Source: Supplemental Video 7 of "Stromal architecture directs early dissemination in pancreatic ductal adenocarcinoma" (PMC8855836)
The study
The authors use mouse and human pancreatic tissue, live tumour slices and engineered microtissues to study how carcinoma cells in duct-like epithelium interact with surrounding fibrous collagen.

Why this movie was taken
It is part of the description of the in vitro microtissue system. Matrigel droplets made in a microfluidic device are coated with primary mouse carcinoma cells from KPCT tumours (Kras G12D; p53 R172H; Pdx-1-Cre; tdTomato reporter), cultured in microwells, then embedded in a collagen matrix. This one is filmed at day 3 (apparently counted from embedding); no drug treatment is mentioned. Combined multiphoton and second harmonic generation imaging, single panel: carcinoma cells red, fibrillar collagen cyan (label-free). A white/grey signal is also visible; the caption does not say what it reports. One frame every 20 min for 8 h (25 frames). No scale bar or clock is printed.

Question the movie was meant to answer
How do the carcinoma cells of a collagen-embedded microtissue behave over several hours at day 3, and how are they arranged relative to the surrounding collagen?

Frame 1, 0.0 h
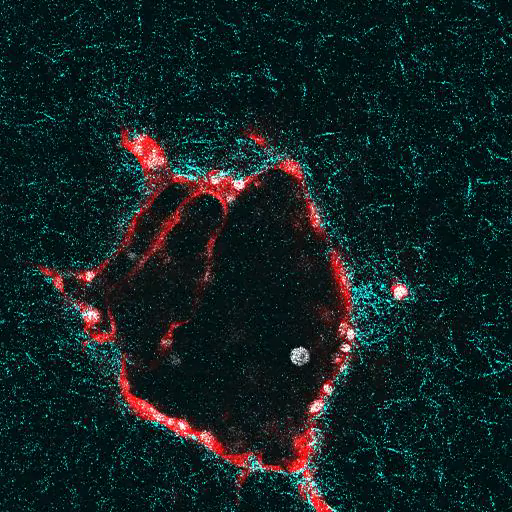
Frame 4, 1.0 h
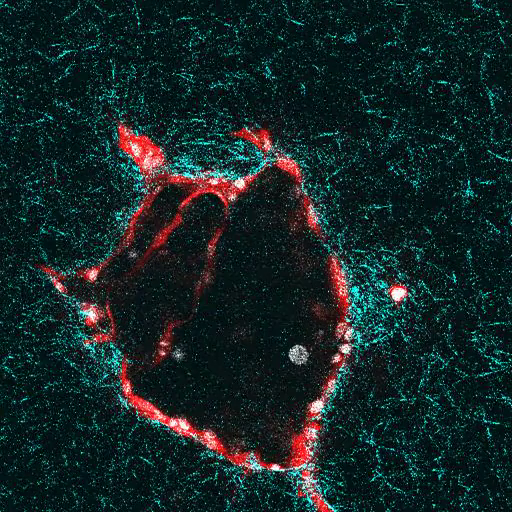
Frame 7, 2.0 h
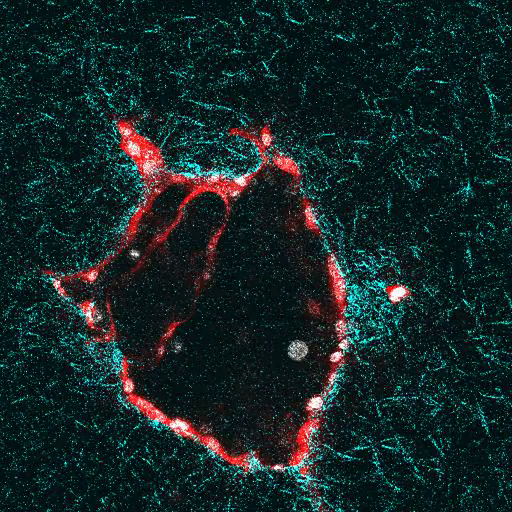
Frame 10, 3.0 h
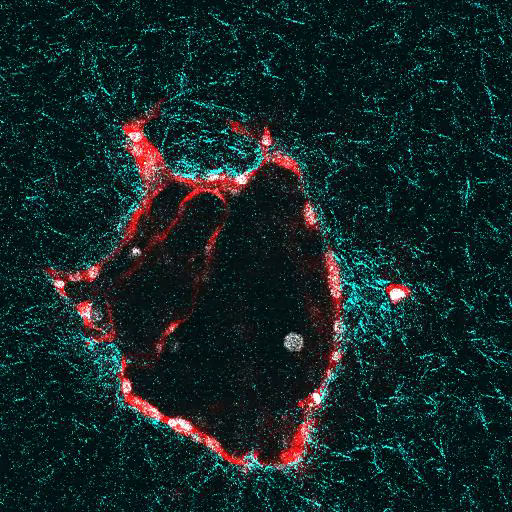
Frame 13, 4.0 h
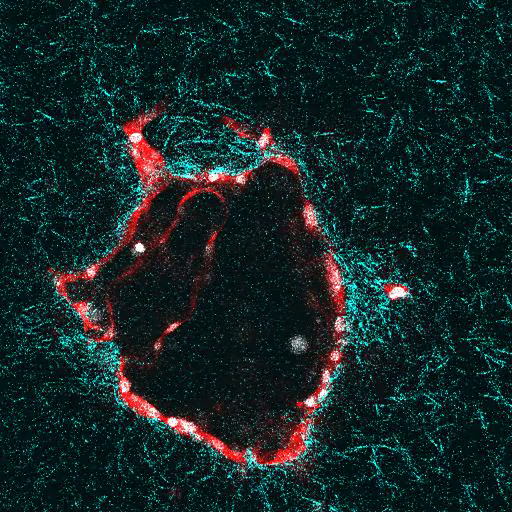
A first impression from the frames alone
A tdTomato-poor DNA body in a core pocket condenses, brightens, then becomes large and pale, as in cell death. Seen: a faint spot at 0.0 h becomes small and compact by about 2.0 h and very bright at 3.3-4.3 h. It gains a dimmer lobe beside it at about 4.3-5.3 h, then turns into a broader, paler disc by 6.0-8.0 h, while shifting by about its own diameter. It never has an obvious tdTomato shell. The notes do not follow it. Its late form resembles the larger pale, speckled body elsewhere in the core. Known: pyknosis followed by swelling and loss of membrane integrity can give this order, and loss of cytoplasmic protein could explain the missing tdTomato. Inference: cells on the core side may be dying and leaving nuclear ghosts, an early step of clearing a lumen-like space. Two bodies at different depths passing through the section is the main alternative.

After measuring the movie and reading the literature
A DNA body in the gel core changes
In the gel core of one pancreatic tumour microtissue, one white, nucleus-like body without a clear red cell around it appears, brightens and then becomes a paler, somewhat wider disc over eight hours, but one optical plane cannot show whether its cell is dying or the body is moving through the plane.

Two tests the death reading needs cannot be run, as the movie has neither depth nor a death marker. A third, shrinkage during condensation, came out against it.

The microtissue is a Matrigel ball coated by red carcinoma cells, with red strands in its core and a few isolated white bodies. The paper's figures label white as "Nucleus", so these are probably nuclei or remnants.

The body is real. It is faint for the first hour, brightest at about 3.7-5.3 h, then pale, and drifts about 22 pixels. It has no closed red shell, though some red lies nearby. It does not condense: its width holds and then grows while in-plane signal rises about tenfold, at every threshold tried. That needs entry into the plane or dye uptake. After the peak an off-centre bright cap is lost, unevenly, while the rest brightens. Late swelling is uncertain: fitted width grows, the outline does not, and a simulation shows that bright discs read about 2 pixels too wide, so a true growth of roughly 12% is possible. I had read the flat outline as constant size; that was too strong.

The sequence occurs in 1 of 4 core bodies. Two mainly fade and one brightens late. Such different trends exclude one common change in light or stain and fit movement relative to the plane. Distant collagen also loses correlation with the first frame, though remodelling and noise could do that too. Against pure passage, the fading cap in a nearly unchanged outline is not what a uniform sphere gives; two touching bodies, or chromatin spreading inside one nucleus, would fit better. Among 38 automatic tracks its rise is the largest, so it is not simply typical.

Lack of tdTomato and isolation suggest a dead cell, but this is inferred. A death sequence caught live is possible (about 20%), not shown. Clearing of a lumen-like space is untested here: the core is Matrigel, and its strands persist.

Other movies do not help: day 0 has no such body in its core, and movies 8 and 9 are saturated inside. In what I read, the paper does not report it; it counts cleaved caspase-3 between drug groups and mentions anoikis as background. It says live stacks were generally taken at 4-5 um steps, which could settle depth. Death of core cells in pancreatic cancer organoids is published with a caspase reporter (PMC11269295); a nuclear-dye study with true condensation measured shrinkage (PMC3599614). Only the setting would be new, so interest is low.

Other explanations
(1) Real death sequence, a condensed chromatin cap dispersing into a pale nucleus (about 20%). For: cap loss, brighter remainder, about one third loss of in-plane signal after the peak, possible true widening of about 12% once the threshold bias is allowed for. Against: no shrinkage first; tenfold rise needs entry into plane or dye uptake; 1 of 4 bodies only; cap loss is not monotonic (f20, f22). (2) Living cell with cytoplasm out of plane or low tdTomato (about 15%). For: modest red in the annulus in f12-17, strands close. Against: no closed red shell seen in 25 frames. (3) Other: mitosis, dye aggregate, bleed-through (about 5%); no division into two red cells seen. Noise and compression excluded by size and persistence.

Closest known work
Nearest: PMC11269295 (opened in part): live caspase-3 imaging of PDAC organoids; core cells die largely in place and form "dark" lumens, then degrade. Same: carcinoma cells dying inside a duct-like structure. Differs: solid organoid, reporter, many events; here a Matrigel core, one body, no marker. PMC3599614 (opened in part): Hoechst/SYTO 13 time-lapse in neurons; staurosporine nuclei shrink to about 41% area by 6 h. Differs: real shrinkage, absent here. Source PMC8855836 (opened in part). PMC3689819 known by search abstract only (apoptotic clearance of inner cells in mammary acini). Left as new: at most the setting, one body in a Matrigel-cored microtissue.

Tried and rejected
Noise, compression, repeated frames: no near-identical neighbouring frames. Global bleaching or staining change: rejected as sole cause. Condensation by shrinkage: looked for by fit, half-height area and outline; not found. My own first reading that late swelling is only apparent because the outline is flat: withdrawn, since simulation shows a threshold bias of about 2 px. A bright cap in the pale body: 59 px above 180 at f1, 0-3 later, with overall fading, so not a matching case. Automatic tracks are imperfect: third body lost after about frame 10, left-body track sits on the red neighbour until about frame 17, and the 38 tracks include some noise or collagen peaks.

